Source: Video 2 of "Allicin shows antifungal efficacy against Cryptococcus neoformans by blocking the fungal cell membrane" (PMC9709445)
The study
The authors make allicin, a sulfur compound from garlic, by reacting alliin with alliinase, and test what it does to the yeast C. neoformans in culture and in infected mice, and how it might act.

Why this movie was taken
It belongs to the short-term live-cell imaging of C. neoformans strain H99 in a 384-well plate (5 × 10^4 cfu/ml), photographed continuously for about 6 h without allicin or with 1, 2 or 4 MIC (1 MIC = 2 µg/ml). No condition is printed in the frames and the file has no real caption; file order (control, then rising doses) would suggest 1 MIC, but this is unsure and it could be another condition, including the untreated control. Single panel, greyscale transmitted-light view, no fluorescent marker. The white ovals are drawn on the movie and are not explained. The printed clock, read as h:min:s, runs from 01:15:24 to 06:29:08 over 363 frames, about 52 s apart if evenly spaced. No scale bar.

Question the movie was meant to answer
Do the yeast cells divide and increase in number over these hours under this condition, and if so, how often?

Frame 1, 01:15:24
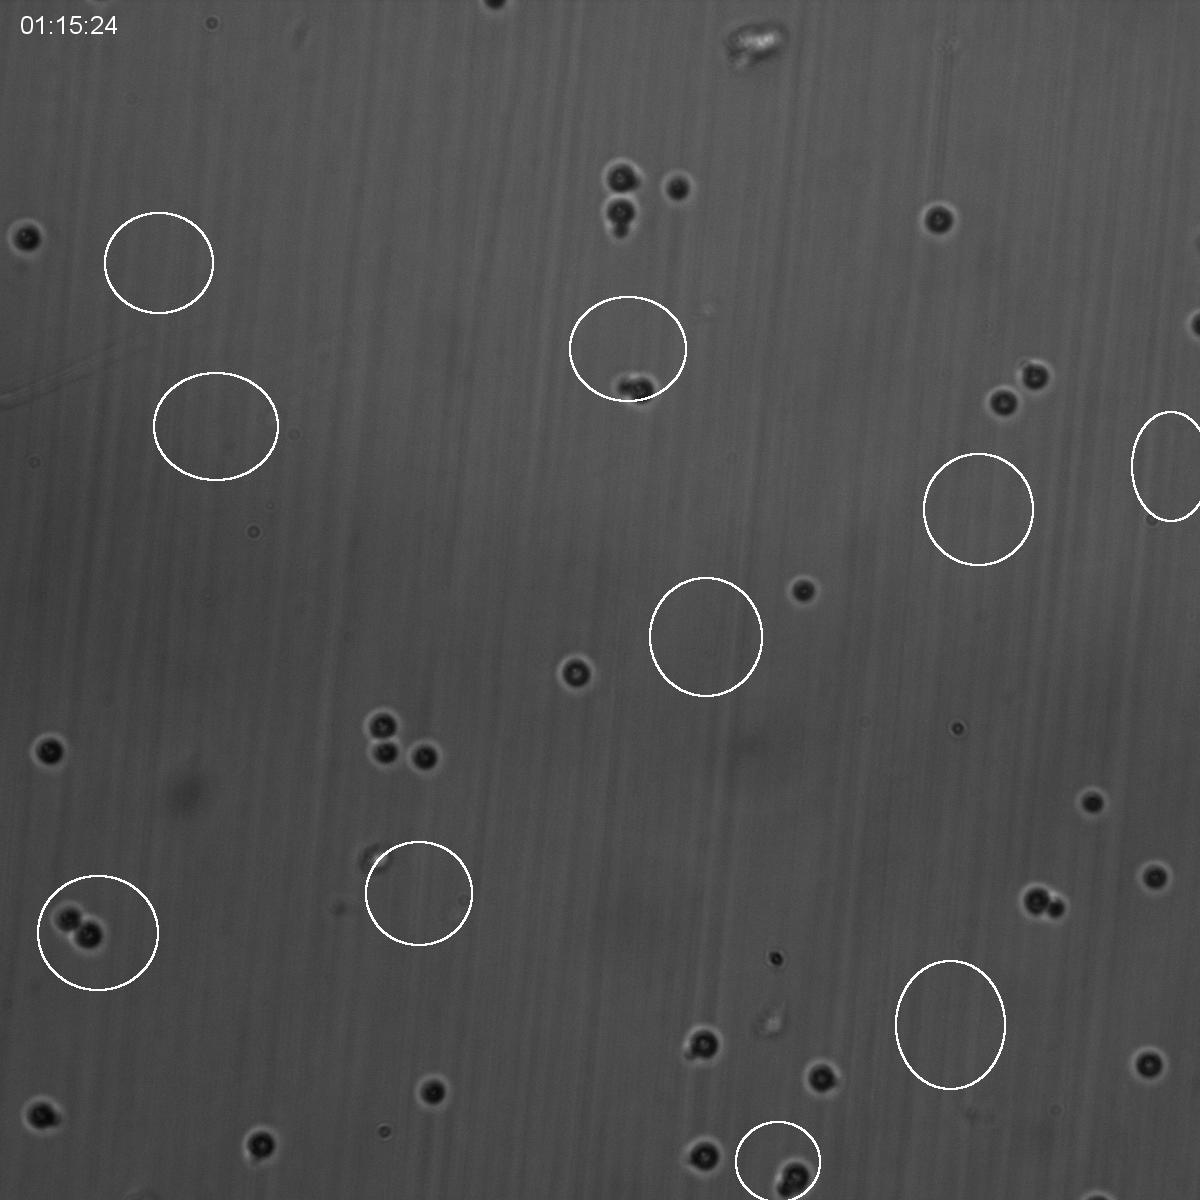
Cryptococcus neoformans is a round, encapsulated yeast that multiplies by budding: a mother cell pushes new wall and membrane out at one site, the bud swells, the nucleus moves into it before dividing (PMC11142667), and the two separate after septation. In rich medium at 30 °C, synchronized cells derived from H99 put out new buds about every 75 minutes (PMC5137879), so five hours of filming could capture two or more rounds, fewer in poorer conditions. The experiment asks whether these cells keep completing that cycle. If allicin is present, which the frame cannot tell us, it could interfere broadly; in other work it enters cells readily and reacts with thiols in glutathione and proteins (PMC8001868).

At the start, the population is sparse, about 30 dark, refractile cell bodies, mostly single and rounded. Several were evidently already in the budding cycle: the lower cell of the upper cluster carries a small bud, as does a cell toward the right, and other cells have small projections. The touching pairs of similar size could be mothers with nearly grown daughters or merely neighbours. A bud shows only that growth began, not that it is continuing. Most ovals enclose no cell, so they may mark places where cells appear later; arrivals by settling or drift must then be separated from births.

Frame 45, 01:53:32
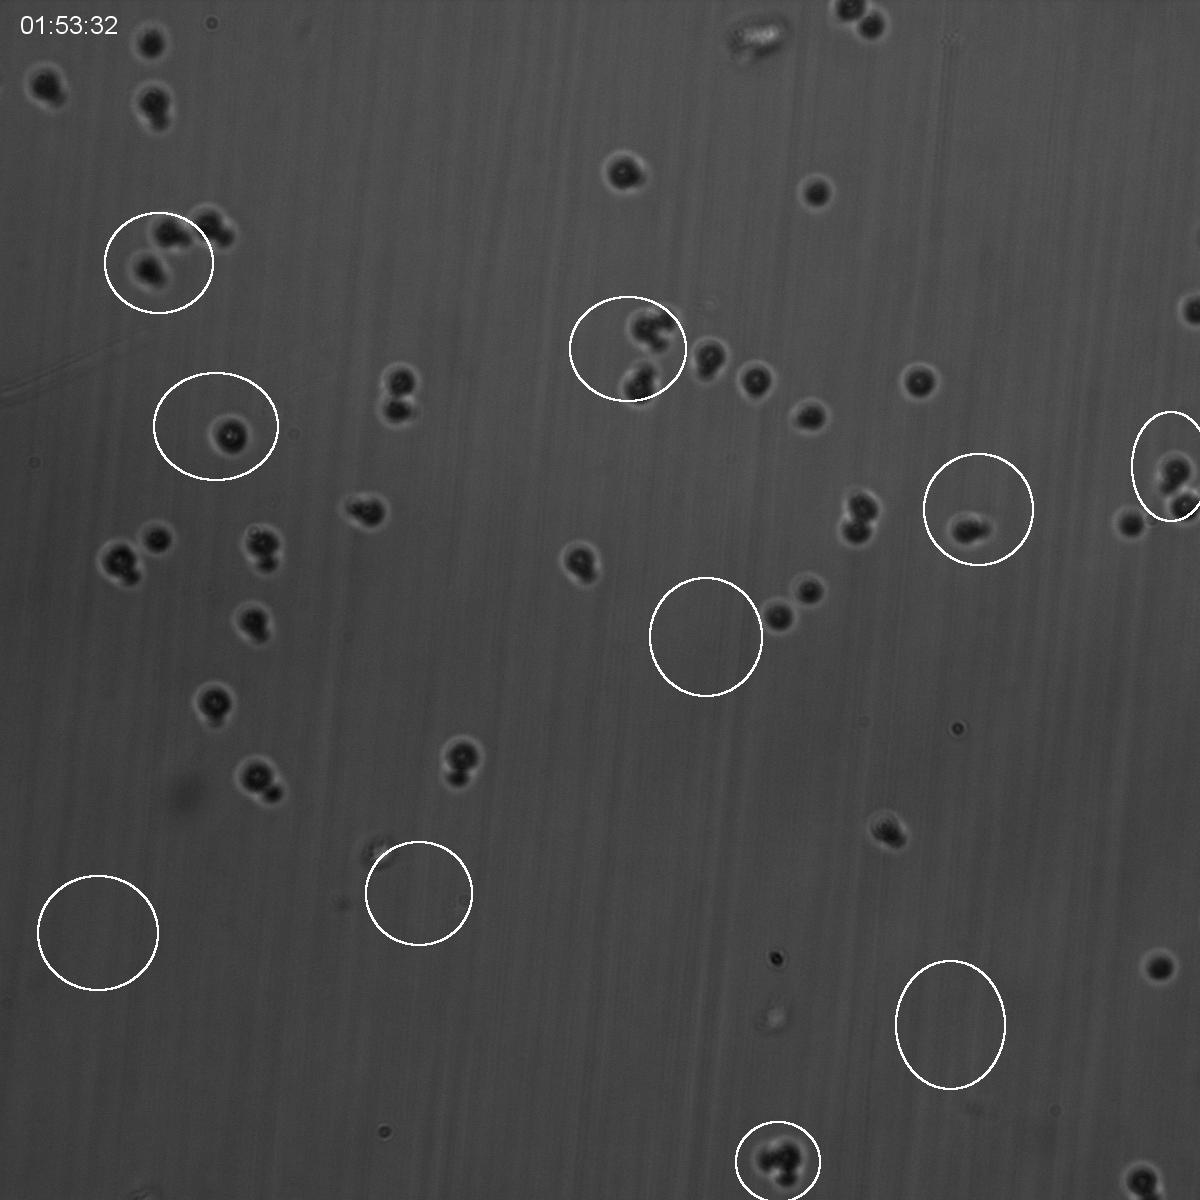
The population is actively budding, but its rise in number cannot yet be read as division. Free cells are being carried through the field: nearly all of the starting cells have left, including the pair in the lower-left oval, while others drifted in and some stuck. The three cells or groups now in the left-hand and right-edge ovals arrived this way, so the increase from about 30 to about 40 cell bodies mixes births with immigration.

The cells that stay put show real growth. In the bottom oval, a budded cell re-settles within the first minute as a three-lobed group, and its smallest lobe then swells from a nub at about 01:18 to a distinct rounded bud by 01:50, with no passing cell joining. The anchored cell near the top also enlarges a small bud. The share of cells with buds agrees: well over half now carry one, against a minority earlier. Since different free cells are being sampled, this suggests, without proving, that many entered the budding cycle together, probably as they resumed growth in fresh medium.

Not all have started. The single cell right of the central oval shows no clear bud after 38 minutes, and another on the left has stayed unbudded for about 25, perhaps because they are in G1.

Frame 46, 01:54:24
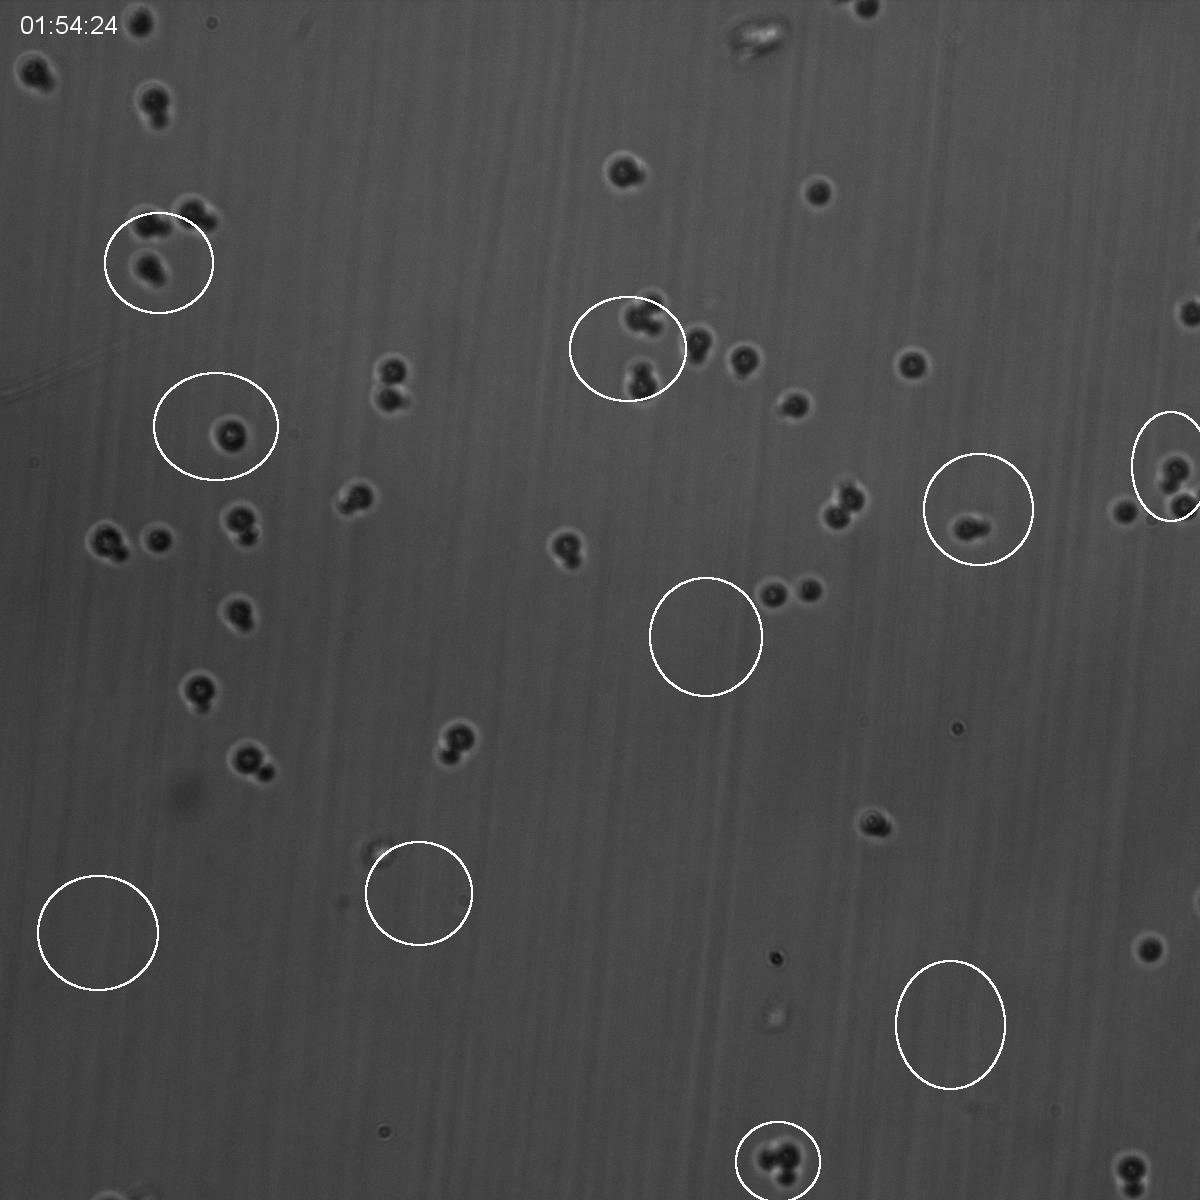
The cells have not visibly advanced through division in these 52 seconds, as expected when a bud takes tens of minutes or more to grow. Cryptococcus yeast cells are not motile, so the shared shift of the free cells toward the upper left is most likely slow flow in the well, while attached cells hold their places.

That flow tests which cells are joined. The budded cell below centre moves and turns with its small bud, and several others also travel as units, so their daughters remain attached, whether or not a septum has formed. By contrast, a budded cell on the left drifts away from its stationary round neighbour: these were separate cells, and the widening gap is not a birth.

Tumbling also changes what can be seen. The cell between the upper and right-hand ovals now shows a bud more clearly on its other side, too quickly for growth. Bud counts from single frames therefore probably miss some budding cells.

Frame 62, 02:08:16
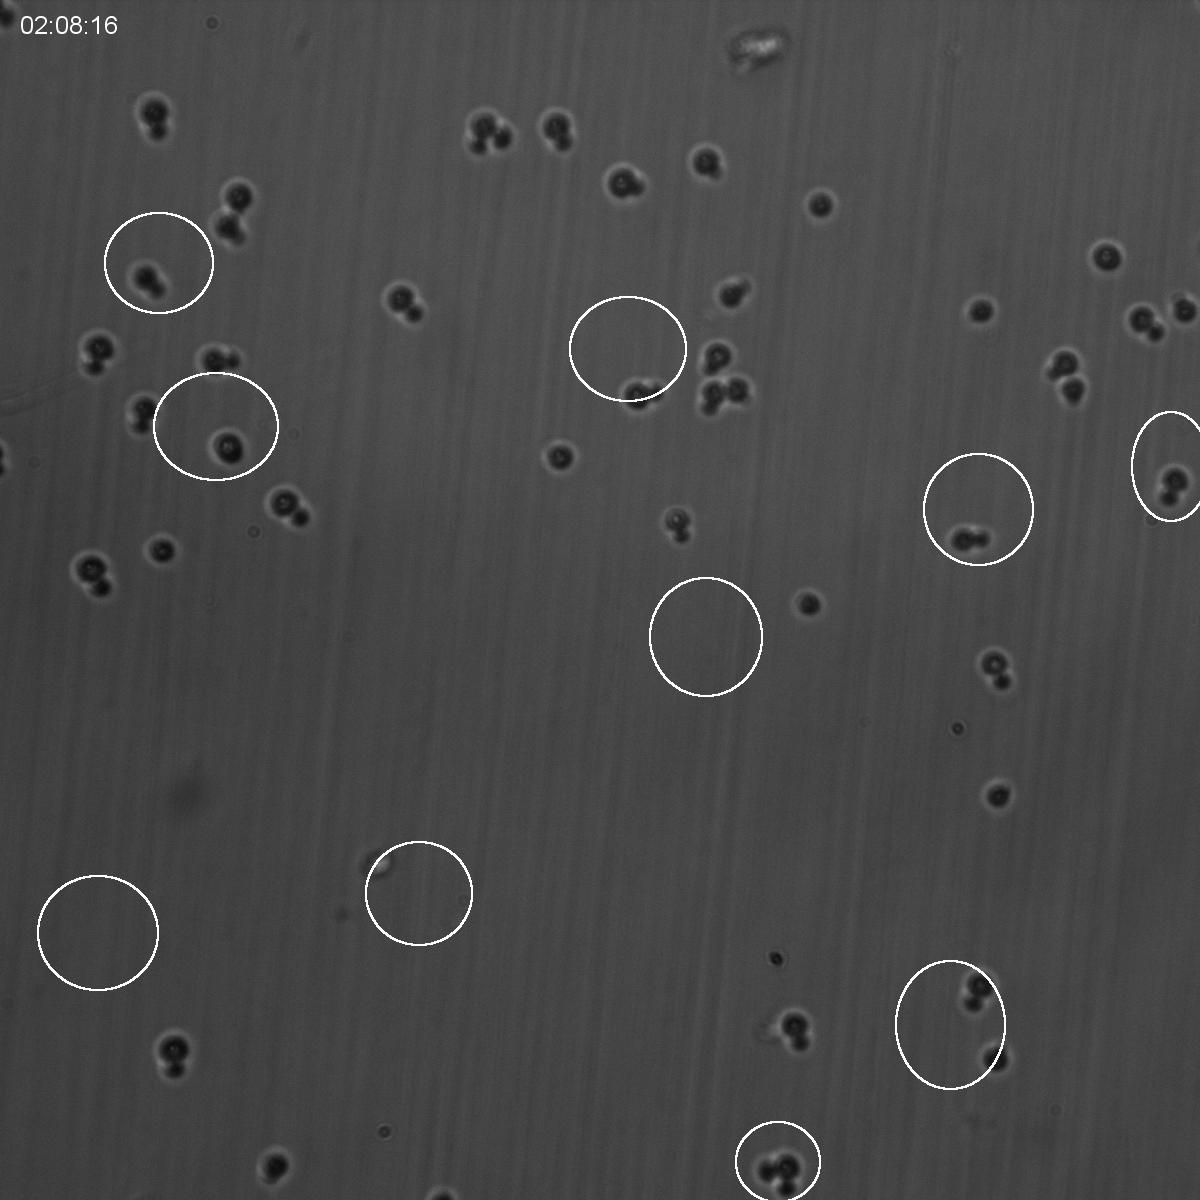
Most cells are now within the budding part of their cycle, roughly two-thirds showing a bud, yet no completed separation can be followed in these 14 minutes. The total stays near 40 because flow carries cells out as others enter; the two budded cells in the lower-right oval drifted in from below.

Attached cells give the best evidence of growth. The buds on the stationary cells in the upper-left and right-hand ovals look more distinct, probably from wall expansion at the bud and a sharper neck, although small focus changes could contribute. The round cell in the second left oval may be starting a bud at its lower edge. Three smaller anchored cells remain unbudded, consistent with newborn daughters still growing in G1, though arrest is possible.

An upper-left pair travelled together throughout, and its lower partner carries its own bud. They are probably mother and daughter, still joined as the next cycle begins, but capsule adhesion would look the same.

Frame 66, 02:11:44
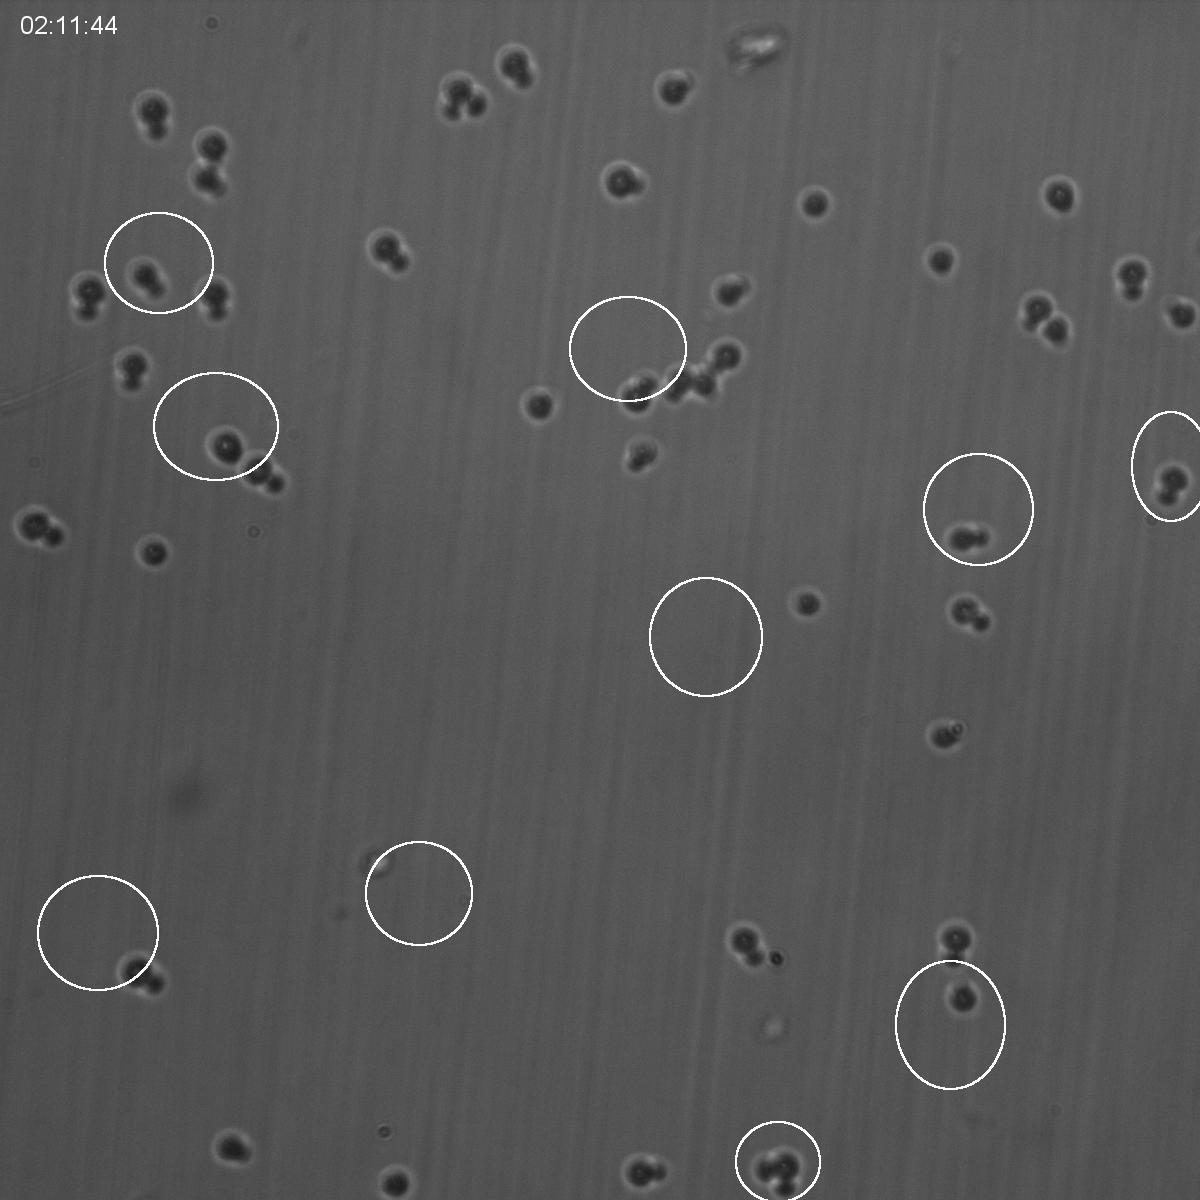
Over these three and a half minutes the yeast rearrange rather than multiply: new clusters form by collision, and I can follow no daughter separating. A budded cell drifts up to the anchored round cell in the second left oval and slows on contact, so what now resembles a three-part budding cluster is two separate cells plus one bud. Near the upper-middle oval, a drifting pair likewise closes up against an anchored budded cell, making a short chain. Contact may hold through capsule or wall adhesion, or the neighbour may simply block the flow.

Flow also creates a false bud: the single cell below the right-hand oval has reached a stationary speck, which now sits beside it like a daughter.

The anchored budded cells show no measurable bud growth, which is expected over so short a time and does not indicate arrest. The possible new bud on the second-oval cell is still unconfirmed, and the new contact will make it harder to judge.

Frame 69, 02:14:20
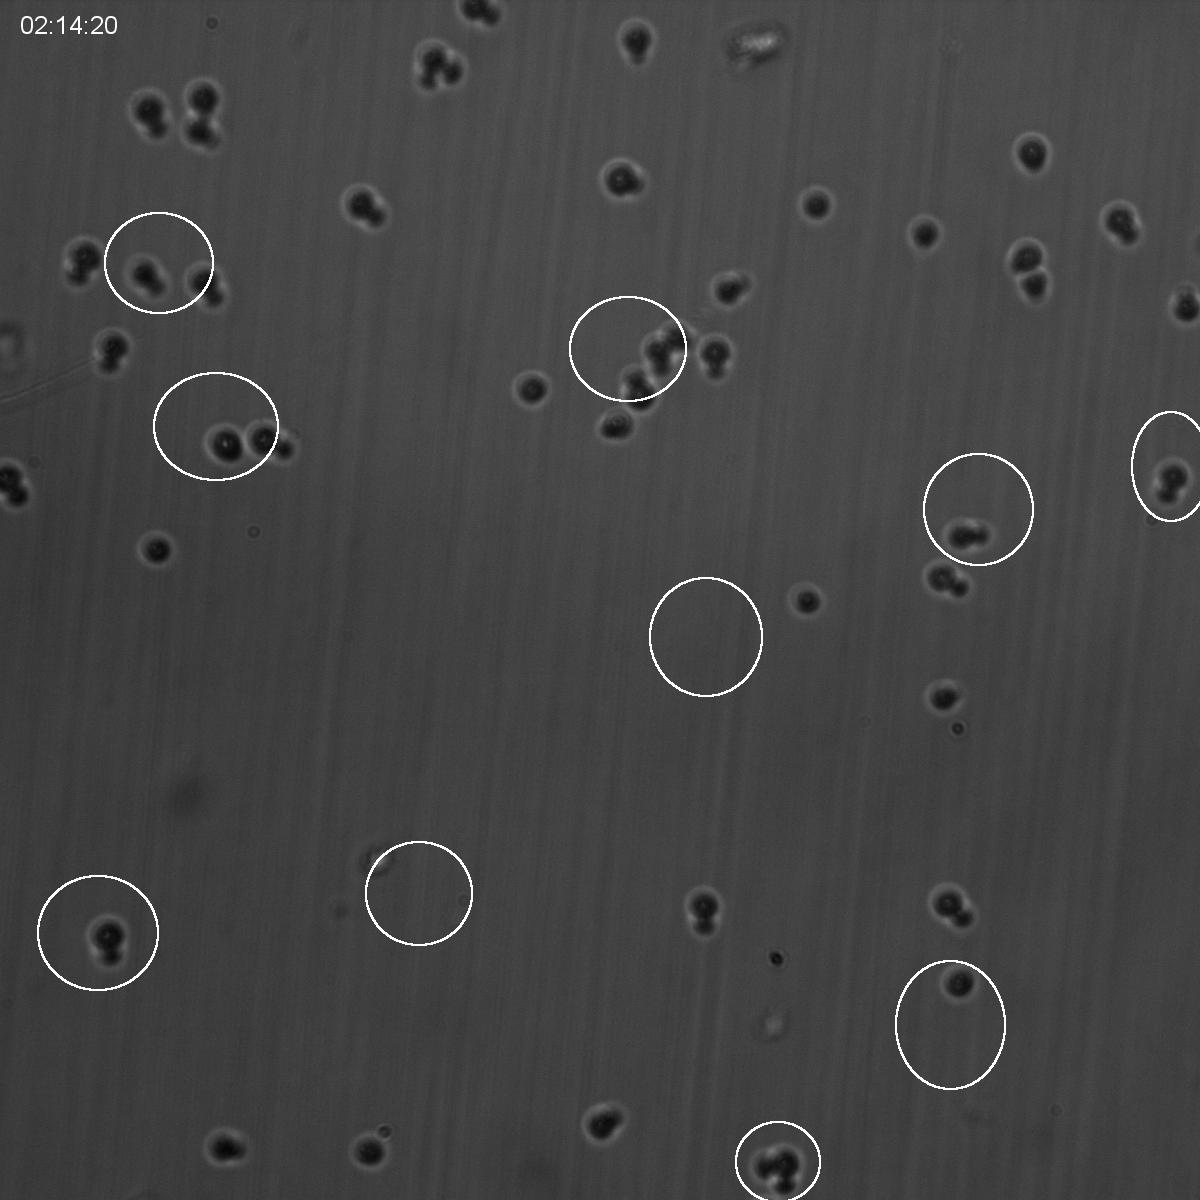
The yeast keep rearranging without a separation I can follow, and the movements show which contacts are not mother-daughter joins. In the second left oval, the visiting cell swings around the anchored round cell from its lower side to its right, keeping its own bud. Such freedom fits loose contact between capsules or walls better than a shared neck. The anchored cell still looks slightly drawn out at its lower edge now that the visitor has moved aside, so an early bud remains possible, but no neck is clear.

Near the upper-middle oval, the drifting pair swings up around its anchored neighbour and leaves another budded cell behind, while a further cell arrives from below. The widening gap is therefore not a birth. Nor is the lower-left oval's new occupant, which drifted in already budded. The cell below the right-hand oval leaves its speck behind, confirming the false bud.

Anchored buds are essentially unchanged, as expected over two and a half minutes.

